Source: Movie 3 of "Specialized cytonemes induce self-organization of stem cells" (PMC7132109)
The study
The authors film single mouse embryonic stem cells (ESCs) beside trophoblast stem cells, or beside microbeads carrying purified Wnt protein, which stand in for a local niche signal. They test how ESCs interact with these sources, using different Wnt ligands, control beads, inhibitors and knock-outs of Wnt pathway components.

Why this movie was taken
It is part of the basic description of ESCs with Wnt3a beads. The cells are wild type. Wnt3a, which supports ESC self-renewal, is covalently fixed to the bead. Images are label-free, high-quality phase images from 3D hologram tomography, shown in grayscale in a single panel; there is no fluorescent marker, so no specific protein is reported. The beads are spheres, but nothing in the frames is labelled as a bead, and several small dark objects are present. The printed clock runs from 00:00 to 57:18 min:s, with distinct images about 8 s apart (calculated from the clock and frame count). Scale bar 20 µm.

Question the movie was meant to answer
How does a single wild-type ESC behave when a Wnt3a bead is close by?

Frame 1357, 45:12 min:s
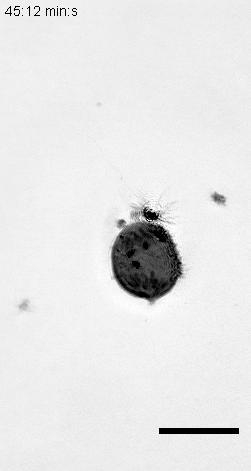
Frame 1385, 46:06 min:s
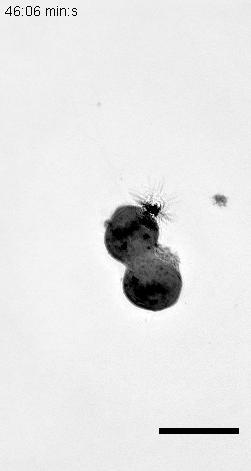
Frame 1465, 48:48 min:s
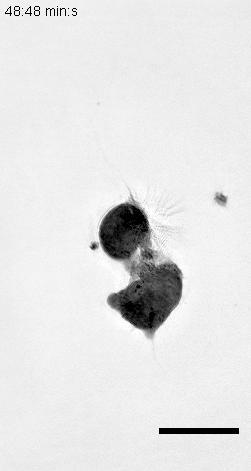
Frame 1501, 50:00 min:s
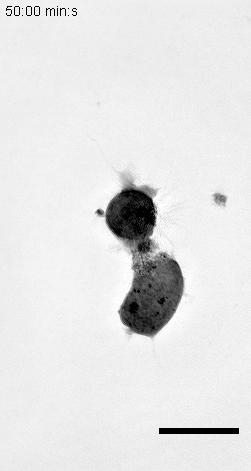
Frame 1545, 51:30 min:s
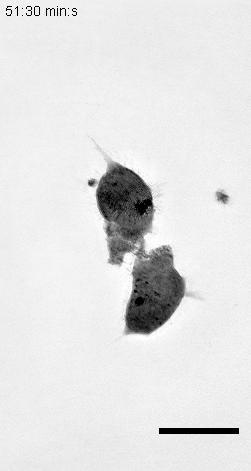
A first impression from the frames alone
Final division axis looks closer to the old retraction thread than to the bead. Seen: at 45:54–46:06 the line through the two daughter lobes leans toward the side of the old front thread, whereas the putative bead lies on the other side of that line. By my rough reading of the contact sheets, the lobe axis is within about 10° of the thread but about 30° off the bead. This is a little further from the bead than the notes estimated, and bead height and daughter shift add error. Established: retraction fibres orient spindles in other adherent cells. Inference: adhesive memory and Wnt position, which the notes treat as inseparable, may separate slightly here and favour the thread. One division cannot decide it.

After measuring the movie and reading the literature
Division's lean from the Wnt bead appears late
In one dividing stem cell the two halves end up leaning toward an old attachment thread and away from the Wnt bead, but two of three measurements place this lean only once the cell is pinching in two, so it does not show which cue set the division direction.

A mouse embryonic stem cell pulls in a Wnt3a bead, rounds up and divides, leaving a thin thread where its front had been. The first reader saw the daughters line up with the thread rather than the bead and asked whether adhesive memory might win over Wnt. There is one division here, and none beside a bead in the five other movies viewed.

What cannot be tested comes first. Bead height is unknown, no thread was cut, and no inactivated bead was filmed. The angle at anaphase onset was measured three ways and stays unresolved.

The late lean is real. At frames 1375-1381 all three methods put the chromosome axis nearer the thread's visible tip than the bead, with 19-35 degrees to the bead in the two phantom-tested methods. The background is steady.

Earlier, the lean is not dependable. Between 1351 and 1369 the axis is nearer the thread tip in 4 of 7 frames with granules masked, 2 of 7 with granules kept, and 0 of 7 by a band method that reads the direction across the plates. Meanwhile a bleb swells beside the bead and the bead moves about 15 degrees right. Later the lobes swing past the thread tip to -35 degrees and back to -25. Daughters shifting in cytokinesis would do this, but the cause is untested.

Some measurements go against this reading. With granules masked, 3 of 3 onset frames (1342-1348) lie at -16 to -19 degrees, close to the thread tip and the interphase axis. The weak outline axis at 1354-1357 agrees. The granule-kept fit gives 0 of 3, and the band method cannot read 1342-1345. The methods also differ by about 20 degrees at 1363-1369. An early lean is possible but not shown.

The two cues barely differ. The thread's line, extended inward, passes through the place where the bead sat before anaphase. Measured against that line instead of the tip, even the late preference holds in only 1 of 3 frames by the band method. The chromosomes were seen as a face-on rosette earlier, so the spindle probably tipped into the plane late.

The legend says the bead orients the division; Figs. 1-4 plot no division angle. The nearest paper, PMC8177892, shows the bead bias over many ESCs; fibre or shape effects are known in other cells.

Verdict: late lean confirmed in one division; the claim that it favours adhesion over Wnt is not supported.

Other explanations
1. Adhesive memory (fibres or interphase long axis) set the spindle (about 30%). For: interphase axis about -14; masked onset fits 3 of 3 near the tip; known mechanism in HeLa and NIH/3T3. Against: band method 0 of 9 frames nearer the tip in 1348-1372; the thread line itself runs through the bead site.

2. Bead set the spindle (about 30%). For: bead within 3 degrees of vertical to 1354; band and granule-kept axes nearer the bead in mid-anaphase; WT ESC populations divide toward Wnt3a beads, not inactivated ones. Against: masked onset fits about 16 degrees off.

3. Both together (about 40%): the two cues are nearly collinear at the cell edge. Not testable in one division.

4. Projection. A rosette seen face-on for much of prometaphase suggests the spindle pointed partly along the view before tipping into the plane; bead height is unknown. Not excluded; it would weaken every in-plane angle.

5. Stage drift: excluded here.

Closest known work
PMC8177892 (opened), nearest: same cell type and beads, bead angle at anaphase; WT most often 85-90 degrees to the minor axis, inactivated beads random. It has controls and many cells; in the passages read it does not compare fibres or interphase axis.

PMC12660846 (opened): HeLa with Wnt3a beads; balance of bead and substrate-adhesion forces in z; caveolin-1 needed. Nearest on 'Wnt versus adhesion'; no in-plane contest with single fibres in the passages read.

PMC4910015 (opened): edge retraction and fibre-linked cortex predict the HeLa spindle axis; no Wnt source.

PMC12193269 (opened): the last long axis before rounding predicts the spindle (HeLa, NIH/3T3); no Wnt.

PMC7521479 (opened): interphase shape can orient the spindle without local fibre cues.

Left as new: only a late in-plane swing of one bead-carrying ESC doublet past its old thread, cause untested.

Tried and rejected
Outline axis at onset: cell too round (eccentricity 0.2-0.4, 1342-1354). Granule-kept chromosome fit: phantoms pulled right by 20 degrees or more in many settings; reported, not trusted alone. Masked fit: phantom-passed, but may mask real chromatin, and onset ranges are wide. Band method: phantom-passed, yet unreadable at 1342-1345 and scattered at 1363-1372, where it disagrees with the masked fit by about 20 degrees. The phantoms are idealised, so passing them does not guarantee the real frames. Drift rejected. Automatic bead detection failed after 1381.

